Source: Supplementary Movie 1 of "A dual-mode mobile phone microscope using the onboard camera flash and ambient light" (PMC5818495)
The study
The authors build a 3D-printed clip that holds a second phone camera lens in front of an iPhone 6s camera, making a 1x microscope. It works in brightfield, lit by the phone's own flash, or in darkfield, lit by ambient light, and they try it on several kinds of sample.

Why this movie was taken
It is a test of live cattle semen in brightfield. The sample lies between a microscope slide and a coverslip. There is no stain or fluorescent marker; contrast comes from transmitted light. The paper identifies the small dark oval spots as sperm heads; it does not identify the round or blurred objects. Single panel, phone "Video" mode at 3x digital zoom, about 21 s in total. No clock or scale bar is printed; from the stated pixel size (0.73 µm in the original recording) the field is probably about 1.4 mm wide, if the full frame is shown. Uneven brightness towards the edges is optical vignetting.

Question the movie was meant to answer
Can individual sperm be seen and followed with this microscope, and how, if at all, does each one move?

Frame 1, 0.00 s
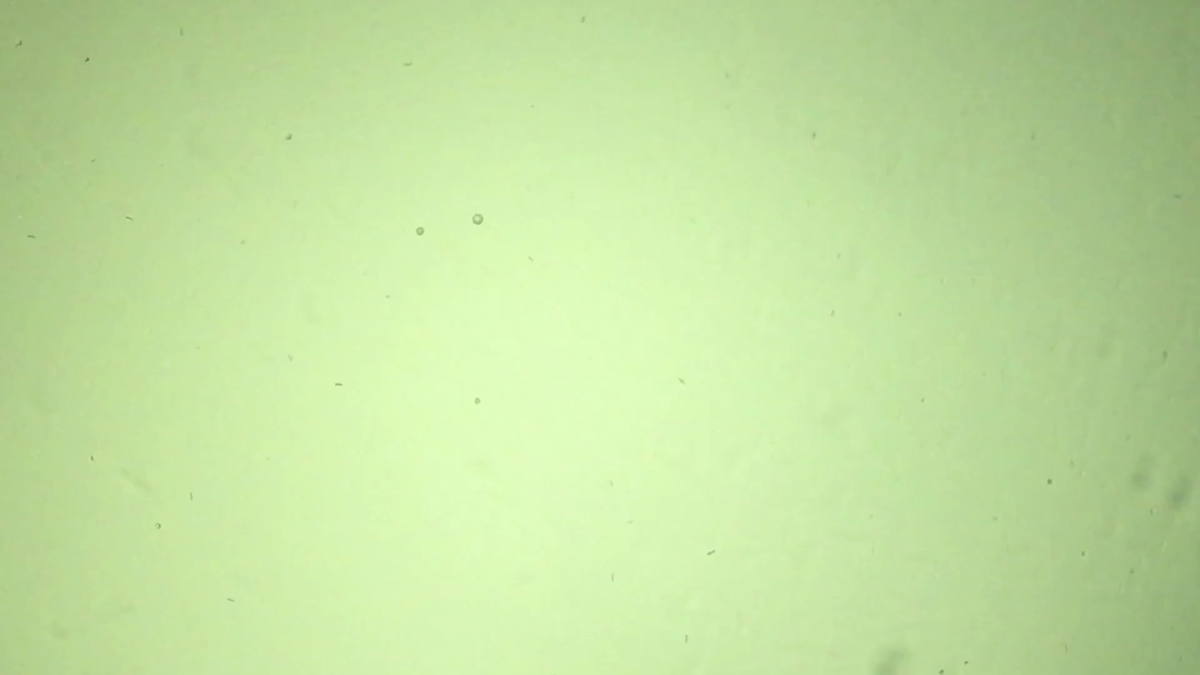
Bull sperm are suspended in a thin fluid layer between slide and coverslip, each a self-propelled cell carrying condensed DNA in a flattened head. From other work, a bull sperm head is about 9 µm long and half as wide, behind it a midpiece packed with mitochondria, and a flagellum of roughly 50 µm. Dynein motors, fuelled by ATP from mitochondrial respiration and glycolysis, slide the tail's microtubule doublets past one another. That sliding becomes a travelling bend that pushes the head forward, usually rolling it as well.

Here the cells are sparse: a few dozen small dark heads lie well apart and point in many directions, so individuals should be easy to follow. Neat bull semen is far denser, so this sample was probably diluted. Some heads appear as thin dark dashes and others as fainter ovals, probably because flat heads are seen edge-on or face-on, or lie at different depths. No tails are resolved, so flagellar beating will have to be inferred from head movement. The few ringed, round bodies are unidentified, perhaps droplets or bubbles.

A single frame cannot separate swimming cells from immotile ones. Cells that change position independently of their neighbours would be swimming; shared displacement would indicate fluid drift.

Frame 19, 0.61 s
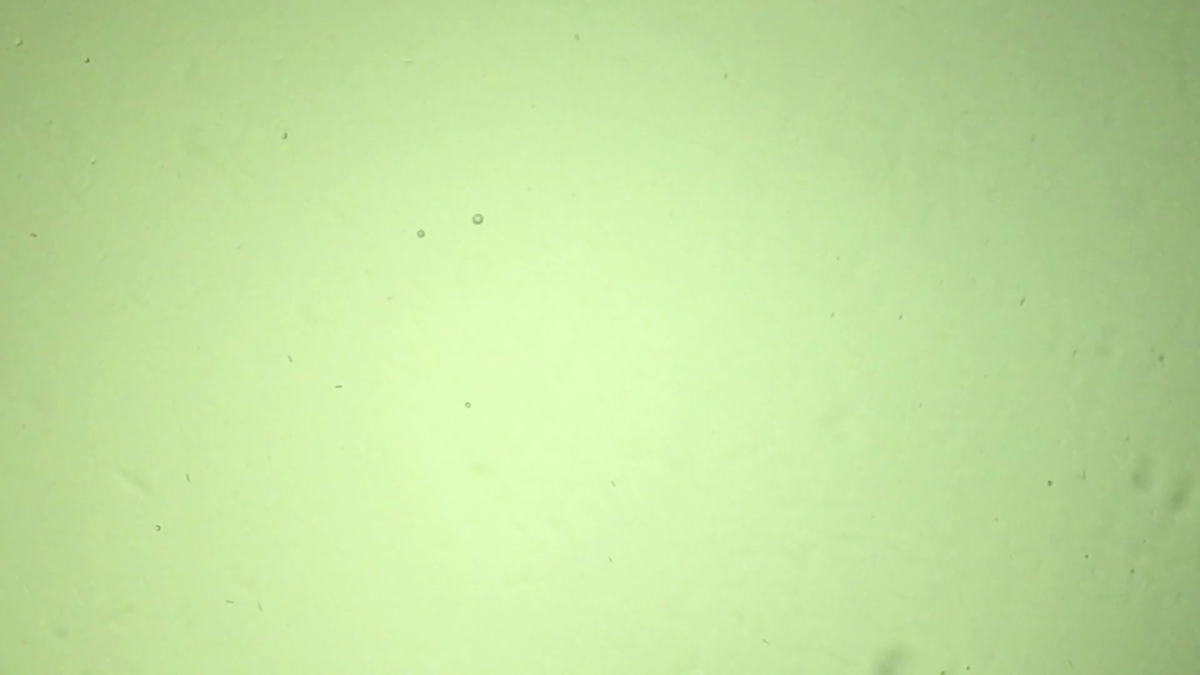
Part of this population is swimming while other cells make no headway. Below centre, one steadily dark head glides about 20 µm in 0.6 s, roughly 34 µm/s, in small even steps, and another near the upper edge covers much the same distance while its course bends. Objects that do not swim shift far less, so a beating flagellum rather than flow must drive these two. Several heads, including those left of and below centre, stay within a few micrometres of where they began.

Other heads come and go, particularly at right, some holding one place for about 0.2 s before fading. The likeliest cause is rolling: as the flagellum turns the cell, its flattened head alternates between a dark edge-on and a pale face-on view, a repeating change already seen in bull sperm swimming away from glass (PMC4667638). Movement in depth could do the same. Disappearance alone therefore does not prove forward swimming, and the flickering heads cannot yet be linked in so short a time.

One small round body creeps about 10 µm sideways while the larger ringed one stays put, suggesting local flow or a push from a passing cell. Stationary heads may belong to dead cells or to live cells stuck to the glass.

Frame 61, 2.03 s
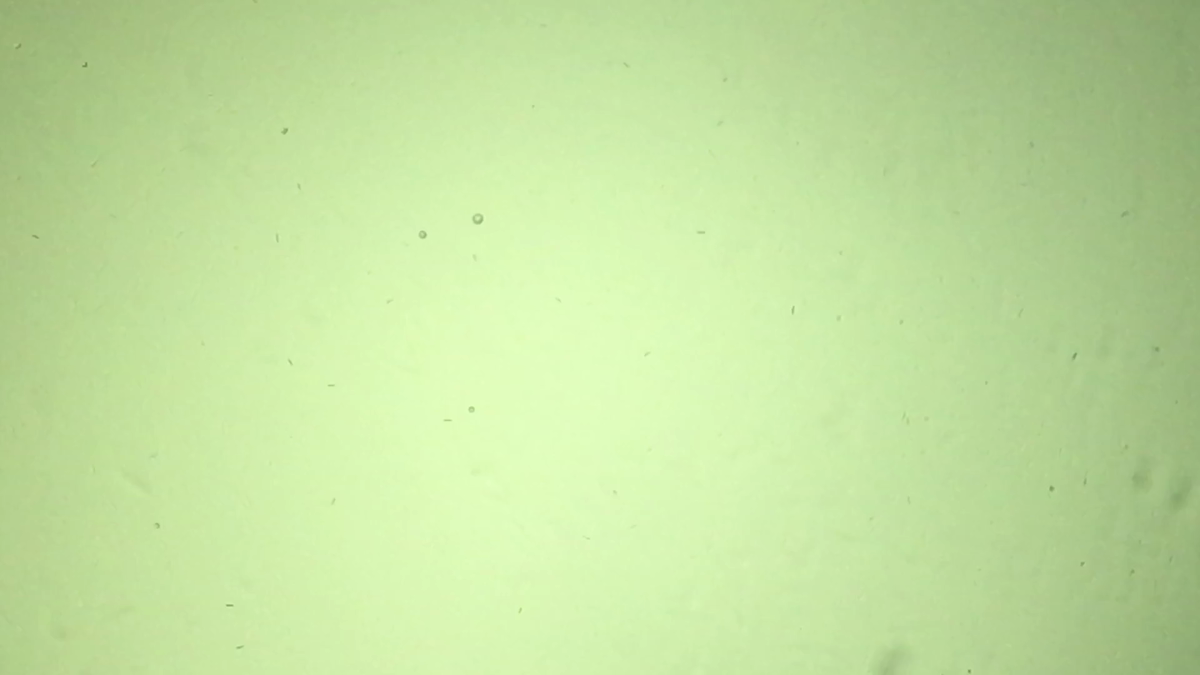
Two kinds of swimming are separating more clearly, alongside sperm that stay near one spot. One kind flashes: on the right side a head darkens five times between 0.74 and 1.96 s, each time further along one nearly straight line, covering about 53 µm at some 44 µm/s. Three others at lower left and lower right, and one at upper left, do the same at about 40 µm/s, a flash every 0.3–0.4 s. A cell rolling about its long axis would look like this, its flattened head dark when edge-on and nearly invisible between. In bovine sperm, rolling averages out a lopsided beat and keeps the path straight, whereas non-rolling cells circle (PMC8387022).

The other kind fits that contrast: the two gliding heads near the upper edge and below centre stay dark and follow arcs of about 30–45 µm radius, as expected if they are not rolling.

One dark, tilted head near the right edge keeps its place for about 1.4 s yet repeatedly pales and darkens, probably a live cell stuck to the glass whose beating tail rocks its head. Several persistent heads and the small round body shift only a few micrometres, many in a similar direction, while the ringed body does not move; slow local flow probably carries loosely held objects.

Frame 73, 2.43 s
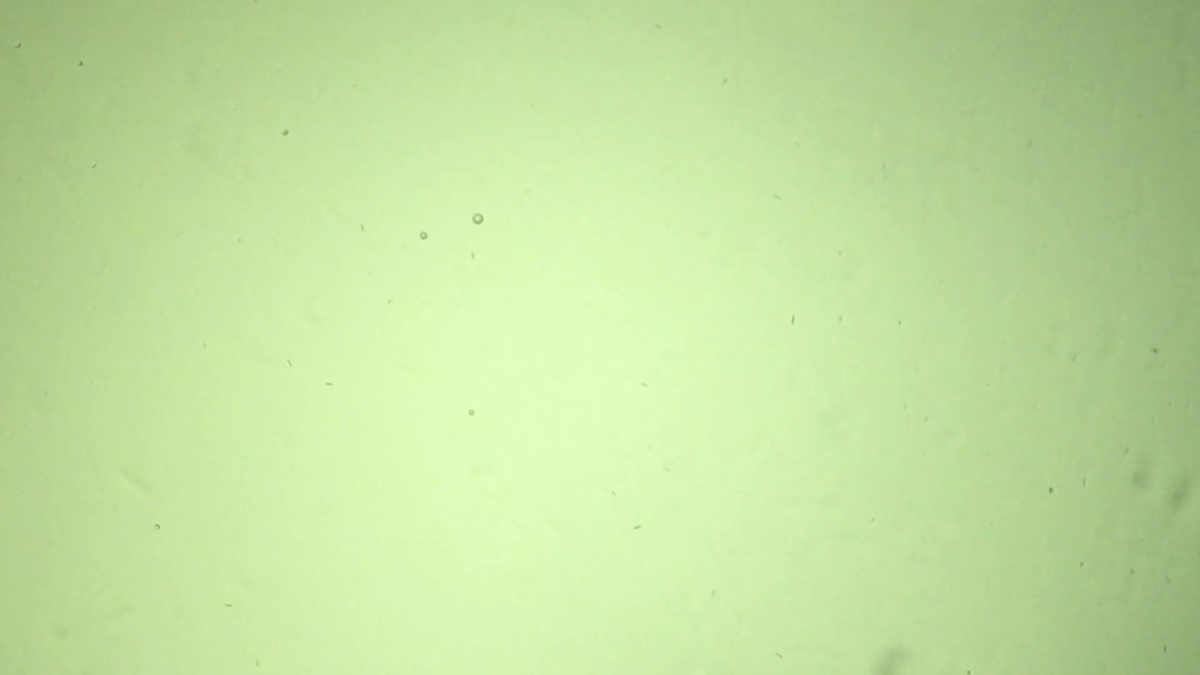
Two sperm make short displacements that drift cannot explain, one from each kind of swimming. Right of centre, one narrow head advances roughly 10 µm along its long axis in 0.4 s, in small successive steps and dark throughout, bending as it goes, while a fainter neighbour stays put. About 170 µm away, a second cell shows only as flashes at 2.03 and 2.43 s, about 10 µm apart along its own axis; it had flashed at 1.62 s the same distance behind, so a rolling cell moving at a steady 28–30 µm/s in the opposite direction accounts for all three. Two neighbours swimming opposite ways at similar speed cannot be carried by one current.

Near the lower right edge a third head is faster, sweeping through an arc of about 25 µm in the same interval, close to 60 µm/s. Even this is modest: bull sperm averaged about 100 µm/s in bulk fluid and 59 µm/s when confined to a glass surface in other work (PMC4667638). Weak beating, cool temperature or drag at the glass may slow these cells.

The tilted head near the right edge darkens and pales again without leaving its place, which still fits a tethered, rocking cell. Most persistent heads shift only a few micrometres and provide no clear sign of swimming.

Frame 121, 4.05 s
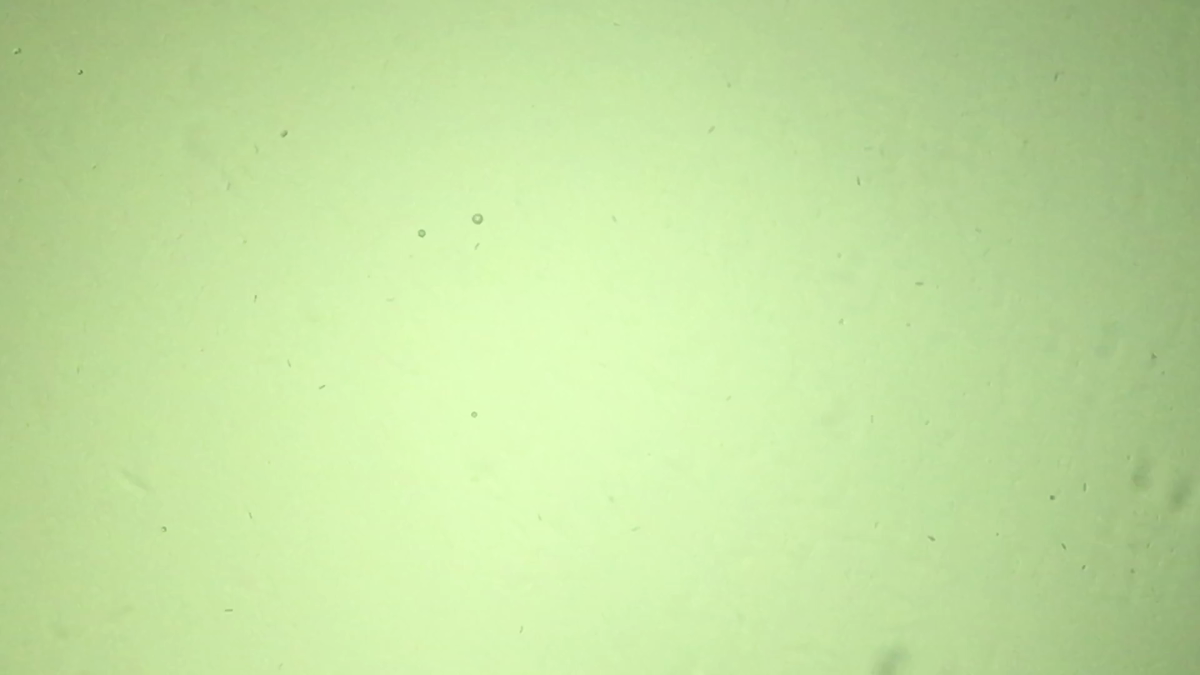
One sperm near the upper edge nearly closes a circle, the plainest case yet of swimming without rolling. Its head stays visible as it comes round the far side between about 2.7 and 4.05 s, at about 30 µm/s, on a loop some 50–60 µm across. A flagellum that beats more to one side, uncorrected by rolling, would steer such a circle.

Other sperm keep flashing along straight lines. At lower right, a slanted head flashes onward along its axis at about 43 µm/s, and others at left and right advance 30–38 µm at roughly 28–40 µm/s, each dark for an instant every 0.3–0.6 s.

Some cells that stay put look alive. Left of centre, one elongated head swings to a new angle while shifting less than 10 µm, as a beating flagellum on a loosely caught cell would do. Below the ringed body, a near-vertical head flickers and fades out by about 3.1 s, then a head tilted the other way darkens about 10 µm from there at 3.85 s; it may be the same cell turned, or a second one. A thin head near the right edge keeps its angle and barely moves, so it may be dead or firmly stuck.

Persistent objects creep only a few µm/s, and not all in the same direction, so flow is probably uneven, with pushes from passing sperm.

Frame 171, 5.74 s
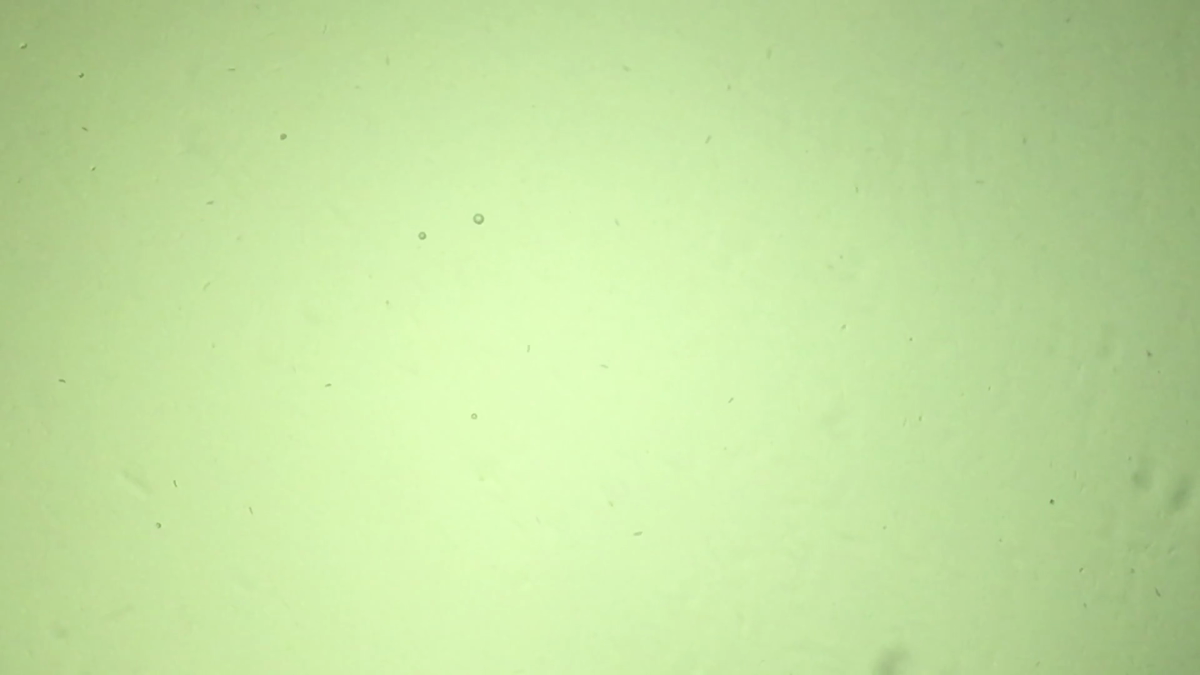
Sperm continue to divide into rolling cells on straight courses, steadily dark cells on curves, and a lingering set. At lower right, one cell flashes six times between 4.1 and 5.7 s along a line of about 73 µm, some 43 µm/s; another entering from the upper edge covers about 56 µm in five flashes at 42 µm/s. Heads that appear sharply and are gone 0.3 s later are therefore often the same few cells showing their edge once per roll or half-roll, not a stream of new ones.

Right of centre, one head stays dark while it turns through roughly 100° on an arc of about 20 µm radius. At lower left another bends more gently at nearly 50 µm/s. Both fit an asymmetric beat without rolling.

One lingering spot right of centre moves about 17 µm, mostly in the first 0.6 s, then nearly stops. Another some 80 µm away creeps only about 6 µm in a similar direction. Uniform drift would not produce that burst; a brief flagellar push or the wake of a passing swimmer could.

The tilted head below the ringed body is no longer visible. It may have freed itself and swum off, or rolled or sunk out of view. The ringed body has barely moved, so bulk flow probably did not sweep the cell away.

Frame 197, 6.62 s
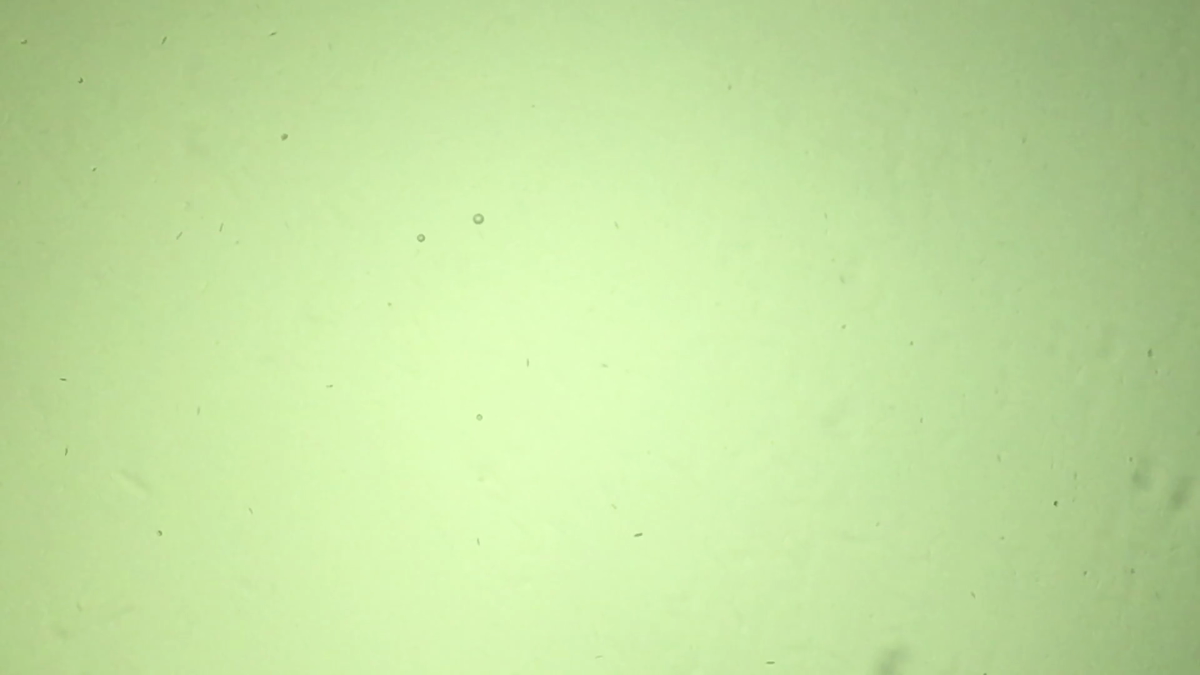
Three sperm curve through this interval with their heads visible almost throughout, a clear view of propulsion without regular rolling. In the upper left, a head advances about 20–25 µm in 0.8 s, in nearly even steps of 3–5 µm, along a bending course it has followed since about 5.1 s; nearby lingering cells shift by only a few micrometres. Steady progress of about 29 µm/s fits a continuously beating tail, though slowly for a progressive bull sperm. It darkens midway and pales by 6.62 s, so it may change depth or tilt. Below the small round body another head covers about 29 µm at 40 µm/s, and right of centre a third makes a tight turn of about 15 µm radius.

Rolling cells still flash along straight lines, for instance at lower right at about 43 µm/s. Several heads seen at only one moment are probably such cells caught during a single flash, since flashes are typically about half a second apart.

Another head about 95 µm from the upper-left swimmer darkens and fades at one spot, as expected if a beating tail rocks a cell stuck to the glass, although depth changes could also do this. A third appears at about 6.18 s and then stays put.

The small round body below centre creeps about 6 µm while the ringed one stays still, consistent with uneven local flow.

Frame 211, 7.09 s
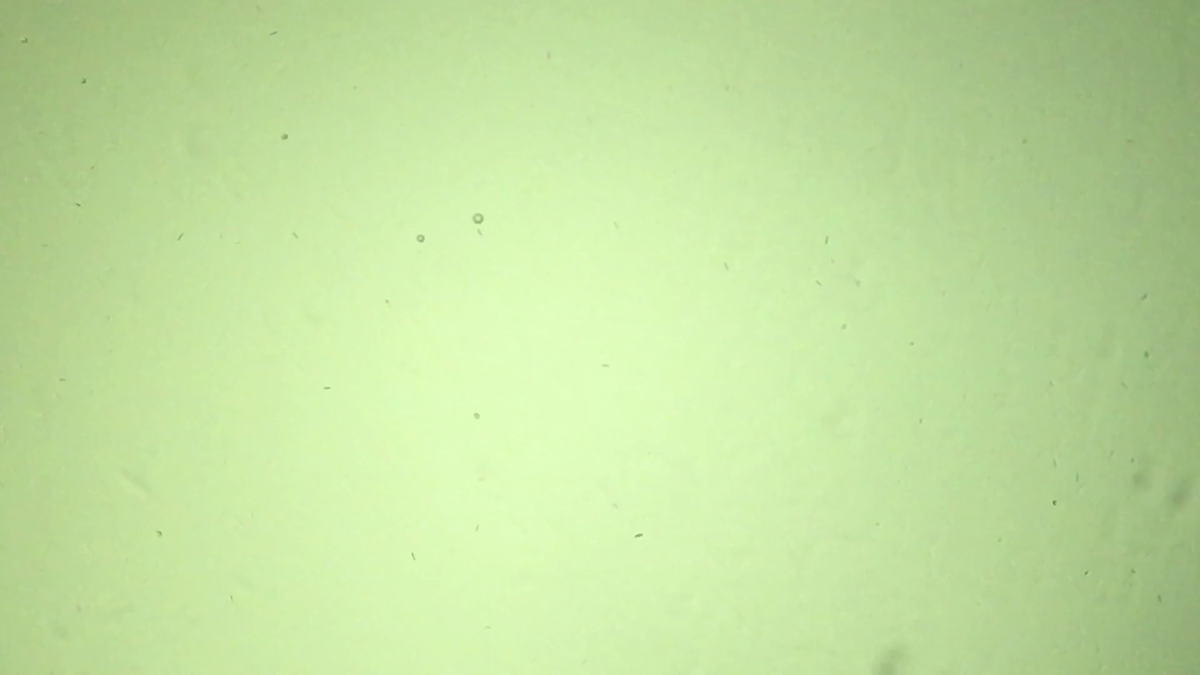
Swimming and loosely held sperm still share the layer, and two curving swimmers can be followed onward. Below the small round body, a near-vertical head advances about 15 µm in 0.47 s, roughly 33 µm/s; its steps continue those it made before 6.6 s, so it is the same cell even though a second head briefly lies beside it. The upper-left swimmer is also still there, moving about 11 µm by 7.0 s as its course goes on bending. Steady visibility along a curve suggests that neither cell is rolling regularly.

At lower right, heads at alternating angles flick on and off beside a persistent dark spot: steep and faint at 6.62 s, nearly flat at 6.75 s, steep again at 6.89 s, and gone by 7.02 s. The spot barely shifts, so local flow is unlikely. If this is one cell, a strong flagellar bend probably swings it about; two swimmers passing or rolling there could look the same.

Another head stays beside the ringed body for at least 0.24 s, perhaps caught there. The dark slanted head below centre keeps its place and angle, as a dead or firmly stuck cell would. Lingering objects near opposite edges creep about 4–6 µm in opposing directions, supporting uneven flow.

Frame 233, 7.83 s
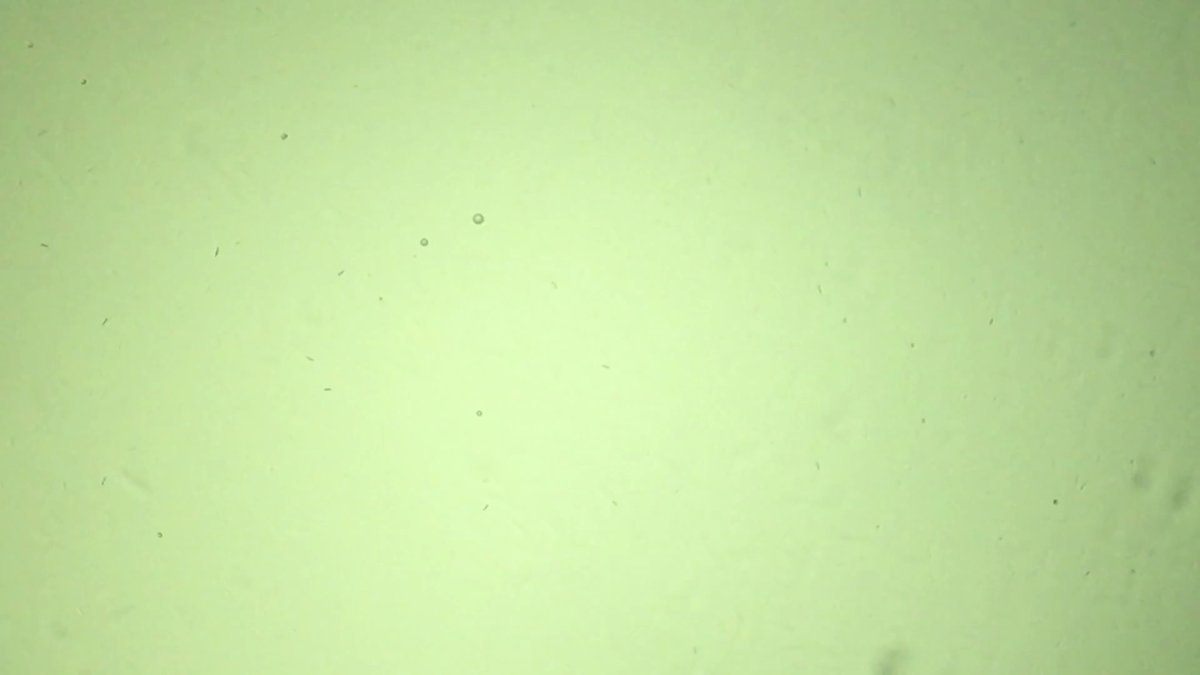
A slanted sperm near the right edge turns out to be a slow swimmer rather than a tethered cell. It is dark at 7.09 s, almost disappears, and is dark again at 7.70 s about 6 µm further along its axis at a similar tilt. Its flashes line up back to about 1.9 s along one straight line at roughly 14 µm/s. Slow rolling with weak forward thrust explains both the flicker and the creep. It lies about 100 µm from the tilted head that rocked in place earlier, so it is a different cell.

The near-vertical swimmer below the small round body advances another 26 µm or so at about 35 µm/s and now leans the other way: its steadily visible head is following a broad arc. A few rolling cells near the upper edge and at left flash along their axes at about 20–30 µm/s.

The dark slanted head below centre, which I called dead or firmly stuck, has gone, so that was premature: it probably swam off or rolled, or sank from focus. The head beside the ringed body has also left view, though the body stayed put. Many lingering cells shift only a few micrometres.

